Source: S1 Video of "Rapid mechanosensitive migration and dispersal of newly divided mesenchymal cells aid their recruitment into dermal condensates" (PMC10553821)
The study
The authors film mesenchymal cells in cultured embryonic mouse and chicken skin, track individual cells through the cell cycle, and ask how they move and how they come to enter dermal condensates.

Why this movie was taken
It is part of the basic description of mesenchymal cell behaviour in unstretched, untreated skin. It is confocal time-lapse of an E13.5 TCF/Lef::H2B-GFP mouse skin explant, in which H2B-GFP labels mesenchymal nuclei. Colour shows depth, not different proteins: red is closest to the epithelium, green is middle, grey is deepest. Magenta, cyan and red dots mark nuclei undergoing mitosis; circles in these colours mark the point of division. There is one panel, with the sequence played twice; tracks are added the second time. The caption says blue tracks are dividing cells and green tracks non-dividing cells, but this may be swapped: three dot colours are listed for dividing cells, and the last frame has three green tracks and more blue ones. Frames are 10 min apart; the clock (h:min:s) runs from 00:00:00 to 04:10:00. Scale bar 50 µm.

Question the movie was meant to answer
How do mesenchymal nuclei move, within and between depths, around the time of division, and how does this compare with cells that do not divide?

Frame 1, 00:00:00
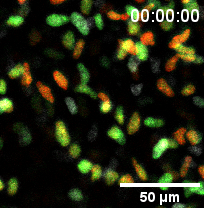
The dermal mesenchyme of E13.5 mouse skin is a loose population of fibroblast-like cells in extracellular matrix beneath the epithelium. At about this stage, work in mouse skin shows that Wnt and ectodysplasin signalling sets up the first hair placodes, and placode-derived Fgf20 then stimulates nearby fibroblasts to move, leave the cell cycle and gather beneath them as dermal condensates (PMC6107334). H2B-GFP sits on chromatin, so it shows nuclear position and chromosome condensation but not cell bodies or protrusions. Because the TCF/Lef promoter drives it, it also reflects Wnt/β-catenin activity, past as well as present, since the protein can outlast the signal (PMC3017038). The dark gaps may therefore hold matrix, cytoplasm or cells with little reporter.

The movie asks whether a cell's movement, sideways or between depths, changes around division compared with non-dividing neighbours.

At the start, the tissue shows no clear condensate. Most nuclei are oval, roughly 8–15 µm long, smooth in outline and pointing in varied directions, as expected of interphase cells without a shared axis. Superficial, middle and deep nuclei are intermixed, and touching ones may simply overlap in projection. A few compact, bright nuclei could be nearing mitosis, but I see no definite metaphase plate or separating chromatids, and no division is marked yet. Movement cannot be judged from one frame.

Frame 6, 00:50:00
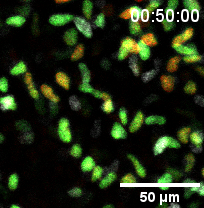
The mesenchymal cells mostly stay among the same neighbours over these 50 minutes, while a few move or change nuclear shape individually. One deep nucleus lengthens along its path and advances roughly 10 µm past its neighbours, fastest between 30 and 40 minutes, then nearly stops. Another, more superficial nucleus draws out long and narrow and travels almost as far, about 9 µm, but moves fastest in the first 30 minutes and then slows. Both fit a cell pulling and squeezing its nucleus through matrix, probably by actomyosin force, although the cell bodies are unseen.

Many superficial nuclei across the field now register as deeper. Because this change is shared, it probably reflects the explant shifting relative to the focal stack, or tissue settling, rather than many cells independently migrating inward; depth changes should be judged against neighbours.

One long superficial nucleus becomes shorter and rounder. This could precede mitosis, but a tilt would look similar, and its chromatin is not clearly condensed. I see no division, so movement here does not require one.

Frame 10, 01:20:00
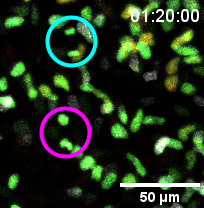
Two mesenchymal cells enter mitosis and separate their chromosomes, giving the first divisions of the sequence. In the lower marked cell, the smooth oval nucleus becomes lobed by 01:00, as expected of condensing, congressing chromosomes, and forms a compact bar by 01:10, probably a metaphase plate seen edge-on. The upper marked cell goes from a dim oval to a small bright bar between 01:00 and 01:10, its H2B-GFP concentrating as chromatin compacts rather than the promoter switching on.

By 01:20 both cells have sister chromatin masses about 14–16 µm apart. Spindle forces, probably aided by cell elongation, thus move chromatin within 10 minutes farther than most neighbouring nuclei move in 30. Both separation axes are tilted from the perpendicular to the earlier bars, suggesting that the spindles or daughters rotated.

Sisters stay in a similar middle depth band. Superficial neighbours still register progressively deeper together, supporting a shared shift rather than mitosis-linked descent.

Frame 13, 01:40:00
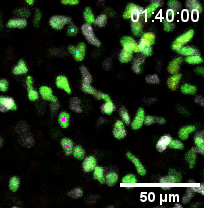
The four daughter cells leave mitosis and rebuild interphase nuclei. By 01:30 the compact, bright chromatin of the lower pair has enlarged into mottled ovals, and by 01:40 each is about 10 µm long. The upper pair's small bars become broader and much dimmer, most clearly in the daughter farther from the lower pair; the other overlaps a neighbour. Chromatin decondensation as the nuclear envelope re-forms would spread the same H2B-GFP through a larger volume, so this dimming need not mean lost Wnt activity.

Separation slows sharply once the chromatids are apart: the upper sisters stay about 14 µm apart, and the lower pair reach only about 17 µm. The fast phase therefore belongs to anaphase and probably cell elongation; the sisters have not yet migrated apart.

Non-dividing cells still reshape: a deep nucleus beside the upper pair advances a few micrometres, and others become pointed or narrower, consistent with local squeezing. The lower daughters register slightly deeper, but so do many neighbours, so descent specific to division is not supported.

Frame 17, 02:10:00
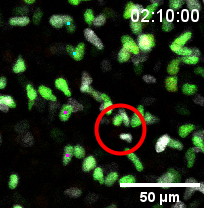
Daughter cells of the lower marked pair now migrate apart after rebuilding their nuclei, so a second, slower separation follows anaphase. Their distance barely changes until 01:50, then grows from about 18 to 27 µm by 02:10. Both nuclei move, and the farther-travelling sister narrows along its path, suggesting that each cell is pulling its nucleus through matrix; residual spindle force is unlikely this late. The upper sisters reach about 19 µm apart, mainly because one moves away. Most non-dividing neighbours shift less.

A third cell divides: its oval nucleus becomes lobed by 01:50, its chromosomes align in a compact bar at 02:00, and by 02:10 sister chromatin masses lie about 12 µm apart. They separate almost perpendicular to the bar, so this division needs little spindle rotation in the plane. One sister registers deeper than the other while neighbours stay broadly stable, suggesting that the spindle was tilted in depth.

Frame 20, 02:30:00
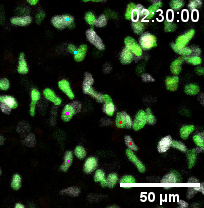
The third dividing cell leaves mitosis and its daughters rebuild interphase nuclei. From 02:10 to 02:20 their compact chromatin broadens and dims while they stay about 12 µm apart, as expected of decondensation after anaphase. The deeper daughter's nucleus is bent at 02:20, then becomes a smooth, narrow oval by 02:30, lying roughly along the line away from its sister. The gap has then grown to about 15 µm, probably an early start to the slower second separation. The sisters remain in different depth bands, which supports a spindle tilted in depth.

The earlier pairs keep separating: the lower sisters reach about 30 µm and the upper about 21 µm. After allowing for a small drift shared with neighbours, one daughter in each pair does most of the moving, so cell migration probably drives this rather than mutual repulsion.

Among the non-dividing cells, one nucleus beyond the lower pair stretches into a wide body with a thin extension on the side toward which it is moving. Its narrow end therefore leads, probably entering a gap in matrix or between cells ahead of the bulk, so nuclear deformation is not specific to division.

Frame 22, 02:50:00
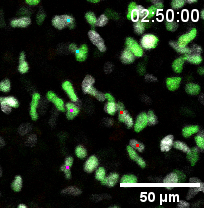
The third pair of daughter cells now enters the slower separation seen earlier in the lower pair, which supports migration beginning soon after nuclear rebuilding. Its sisters go from about 15 to 21 µm apart by 02:40, then only to about 23 µm. Both move relative to neighbours: the shallower one narrows and advances between adjacent nuclei, while the deeper one turns and slides past a long nucleus, so crowding probably steers their paths. They keep different depths.

The lower pair spreads from about 30 to 36 µm, now with both daughters moving in opposite directions. One nucleus becomes forked, perhaps squeezed between competing protrusions or matrix gaps, although an overlapping nucleus could look similar. The upper pair stalls near 20–21 µm, so continued separation is not automatic after division.

The non-dividing nucleus with the thin leading end advances about 4 µm and becomes an even rod, consistent with its bulk following that end through a constriction. I see no new division.

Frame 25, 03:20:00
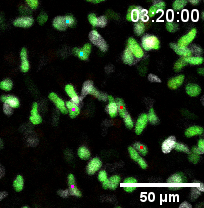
The lower pair's sisters become markedly unequal migrants: their separation rises steadily from about 36 to 48 µm, almost entirely because the forked daughter travels on while its sister stays beside the same neighbours. That daughter's side branch disappears by 03:10, leaving an elongated nucleus and no nucleus where the branch lay. This favours one nucleus caught between two paths, with one arm withdrawn as the cell probably pulled it forward. Its renewed branched look at 03:20 includes overlap with a deep nucleus.

The third pair reaches about 28 µm, mainly through the shallower sister advancing against the small shared drift, while the upper pair gains only about 2 µm. Post-division dispersal is therefore variable.

A rod-like non-dividing nucleus gathers its bulk toward its advancing end, leaving a thin tail, as in confined migration, but moves only about 4 µm. Many nuclei, dividing or not, now register shallower together, reversing the earlier trend and favouring a focal or whole-tissue shift. I see no new division.

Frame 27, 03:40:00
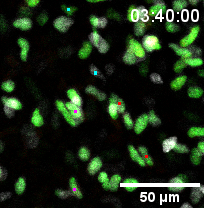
The upper pair's daughters abruptly resume migration after their stall, reaching about 34 µm apart at 03:30 and 43 µm at 03:40, so post-division dispersal can be delayed and episodic. Both move: one makes most of its step in the first 10 minutes, while its sister keeps going, about 15 µm in all. This sister slips from behind a neighbour that barely moves, becoming narrow, dim and deeper as the other emerges shallower. Neighbours show no matching depth shift, so this is probably true movement between layers.

The third pair widens from about 28 to 37 µm, one daughter stretching along a long neighbouring nucleus. The lower pair pauses near 49 µm, and its branched-looking daughter resolves into a single rod beside a deep nucleus, confirming that overlap.

An unmarked deep nucleus draws into a thin strand, then leaves its place and apparently slides about 11 µm to lie beneath the tip of a non-dividing nucleus next to the lower pair's other daughter. Most of its chromatin crosses within about 20 minutes. Fast, squeezing migration is therefore not unique to daughters.

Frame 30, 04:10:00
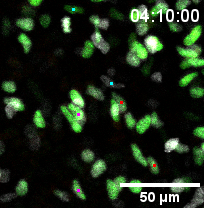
A fourth mesenchymal cell enters mitosis. Its broad, deep nucleus becomes lobed and brighter by 04:00 and forms a compact bar by 04:10, probably a metaphase plate seen edge-on. Beyond the shared drift, the nucleus barely shifts as its chromosomes condense and align. Recording stops before chromatid separation, so this cell's division is not shown.

The earlier daughters keep dispersing, again unequally. The upper pair widens from about 43 to 52 µm, mainly because the deep sister advances roughly 10 µm past a neighbour. Its dim nucleus looks drawn into a thin leading strand, as in squeezing, though overlap with another nucleus is possible. The third pair reaches about 45 µm as the leading daughter slides off the end of its long neighbour and shortens, consistent with release from a tight path. The lower pair stays near 48 µm, prolonging its pause.

Among non-dividing cells, the long nucleus beside the lower pair's stationary daughter swells at its far end, another sign of confined passage without division.

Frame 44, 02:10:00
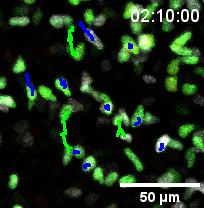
The recording now replays with tracks, so this is the tissue at 02:10 again, not cells returning to earlier places. The three branching green tracks end on the three daughter pairs, so green marks dividing cells and blue non-dividing ones, and the caption's colours are swapped.

By this time the mother cells have left only short paths around their division sites, so most of the dividing lineages' displacement belongs to anaphase and what follows. The lower daughters lie about 27 µm apart within 50 minutes of anaphase, while the third pair has just separated by about 12 µm. Seven of the nine tracked non-dividing nuclei stay within roughly 5 µm over the whole 130 minutes, but two narrow or tapered ones travel about 14 µm. Division thus probably adds a burst of dispersal to a motility that some interphase cells already have. The tracks include tissue drift and show no depth, and how cells were chosen is unknown.

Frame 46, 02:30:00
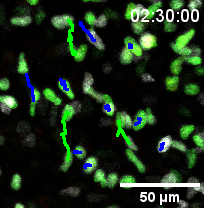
The daughter cells disperse unequally over this interval. Relative to the drifting tissue, one sister in each pair moves roughly 3–4 µm and the other about 1.5 µm or less, so single-cell migration fits better than symmetric pushing apart. The lower and third pairs' moving daughters keep roughly to the line on which their chromatids separated, while the upper pair's veers slightly. Division may therefore set an initial direction, through inherited polarity or an open corridor in the matrix, which neighbours can then bend.

Speed alone does not separate dividing from non-dividing cells. One narrow interphase nucleus advances about 3–4 µm, matching these daughters, while most other tracked non-dividing nuclei barely progress. An untracked nucleus beside it swells into a small knob at its tapered end, as expected if chromatin is squeezing through a tight gap.

Several nuclei and their track ends shift together by about 1 µm, so the tracks include tissue drift, and only movement beyond it shows migration.

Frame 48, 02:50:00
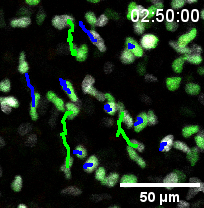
The moving daughter cells bend or slow where other nuclei crowd their path, so division probably supplies a starting direction that local obstacles then alter. In the third pair, the deeper sister turns sharply beside the long nucleus and covers most of its 4–5 µm by 02:40, then nearly stops; its sister instead advances steadily in the opposite direction, about 3 µm per frame, narrowing between neighbours. Sisters thus time their steps independently, which favours separate migration over a shared pushing force.

In the lower pair, the forked daughter keeps its heading for about 4 µm despite its deformed nucleus. Its sister steps 2–3 µm, partly away from the forked daughter and partly sideways, as two interphase nuclei come up against it, so the forked daughter supplies about two-thirds of the widening.

The upper daughters stay put, while a slender non-dividing nucleus adds about 4 µm. Recent division is therefore neither sufficient nor necessary for movement in a given interval.

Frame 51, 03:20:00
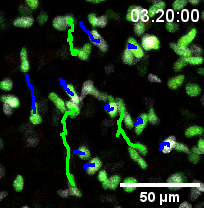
The forked daughter of the lower pair is now the fastest tracked cell, so its post-division migration is sustained rather than a single release from the division site. Its track lengthens by about 4 µm in each 10 minutes, roughly 12 µm in all, while its sister adds about 1 µm. It holds its heading until the last step, then veers as it comes alongside a deeper nucleus, perhaps steered by contact, although the two may only overlap in projection.

The third pair's sister tracks lengthen by roughly 3 µm each in opposing directions, the deeper one curving along its long neighbour. Part of the deeper sister's path is shared tissue drift, which its sister moves against, so the shallower sister supplies most of the real migration, about 4 µm against 2 µm. The upper pair stays paused.

The slender non-dividing nucleus advances 4–5 µm and gathers into a rounded front with a thin tail, as in squeezing. Two others move about 2–3 µm and the rest hardly at all, so over this interval speed does set one daughter apart, but not daughters as a group.

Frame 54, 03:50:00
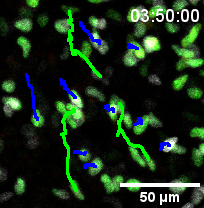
The upper pair's deep daughter breaks its pause and becomes the fastest tracked cell, so the lead passes between daughters as each migrates in bursts. A thin strand of its chromatin extends beyond the overlying neighbour at 03:30, and by 03:40 the bulk has followed. This sequence fits a nucleus being pulled through a tight space, probably by actomyosin force on a stiff organelle. It covers about 17 µm beyond the shared drift, fastest from 03:30 to 03:40, while its sister moves about 7–8 µm the other way, mostly in the first step.

The third pair's deeper sister speeds up after 03:30, covering about 8 µm along its long neighbour, which seems to guide it. The lower pair's forked daughter steps about 3 µm, then nearly stops as a smooth rod.

Most tracked non-dividing nuclei barely move, and the slender one advances about 4 µm as its tail shortens. Yet an untracked deep nucleus finishes moving its bulk about 11 µm, apparently coming to lie beneath the tip of a tracked non-dividing nucleus. It rivals all but the fastest daughter, so these tracks may understate interphase motility.

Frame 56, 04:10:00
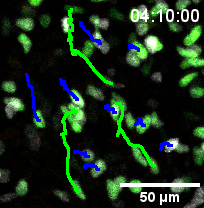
The tissue ends with three daughter pairs dispersed by about 44–52 µm, 2–3 hours after their divisions, yet their migration is still uneven. The upper pair's deep daughter covers another 7–8 µm, slowing as it goes, while its sister barely moves; it turns along its thin leading chromatin strand, suggesting that the cell is steering its nucleus into a new gap. The third pair's deeper daughter advances about 3 µm and slides past its long neighbour as its sister hooks about 2 µm the other way around an interphase nucleus. The lower pair remains paused.

Most tracked non-dividing nuclei share steps of 1–2 µm and now show 6–10 µm net shifts in a similar direction. Tissue drift of about 7 µm accounts for most of this: six of the nine lie within about 2–4 µm of where drift alone would have carried them, so these cells have largely held their places. Two have moved about 11–13 µm through the tissue, and the slender one about 27 µm, so division boosts dispersal without being required for it. The cell condensing into its probable metaphase bar barely moves, placing dispersal after mitosis.

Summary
Mesenchymal cells in this E13.5 dermis form a loose population in which most nuclei hold their place while a few squeeze between neighbours. H2B-GFP shows where their chromatin goes, but not the protrusions or forces moving it. Mother cells shift little as chromosomes condense and align. Anaphase then separates sister chromatin by about 12–16 µm within 10 minutes, in two cells by 01:20 and a third by 02:10. Nuclei re-form over the next 10–20 minutes with little further separation.

A slower dispersal follows, probably by actomyosin-driven migration. It begins about 20–40 minutes after anaphase, sister by sister and in bursts: the lower pair spreads first, the third from 02:30, and the upper makes its main burst after 03:20. By 04:10 sisters lie about 44–52 µm apart, with no sign of a condensate gathering them. A fourth cell reaches a probable metaphase at 04:10. Some interphase cells also migrate through apparently tight gaps, so division adds to an existing motility.

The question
The movie answers this partly. In-plane movement is clear: mothers barely move, anaphase separates sisters quickly (01:20, 02:10), and daughters then migrate intermittently (02:30, 03:40). Once a shared tissue drift of about 7 µm over the movie is allowed for, daughters end roughly 14–34 µm from their division sites within 2–3 hours (04:10). Over the whole 4 hours, six of nine tracked non-dividing nuclei move only about 2–4 µm beyond that drift, but two move about 11–13 µm and one about 27 µm. Division is therefore associated with dispersal but is not required for it.

Depth is poorly resolved. Shared depth changes suggest focal or tissue shift; the third pair separates across depths (02:10), and one upper daughter moves deeper (03:40). Three divisions and unknown cell selection prevent a firm comparison.

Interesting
First, sisters migrate unequally and at different times, even after a long shared pause. This could reflect unequal inheritance of adhesions or polarity, or simply different local space. The asymmetry is clear, its cause unknown. Imaging membrane, actin and centrosomes through many divisions would separate these explanations.

Second, several daughters start along the line of chromatid separation and bend later near other nuclei. Spindle orientation may set an initial heading, or both may follow matrix alignment. I am moderately confident of the pattern from three pairs. Comparing division axes with later headings while imaging collagen, then reorienting spindles or matrix, would test it.

Third, nuclei fork, thin into strands and form head-and-tail shapes in both daughters and interphase cells. Tight spaces may limit dispersal, and nuclear stiffness may influence which cells travel. Deformation is fairly certain, although overlap complicates some cases. High-resolution 3D imaging with matrix labels, and altering lamin A/C or myosin II activity, would test this.

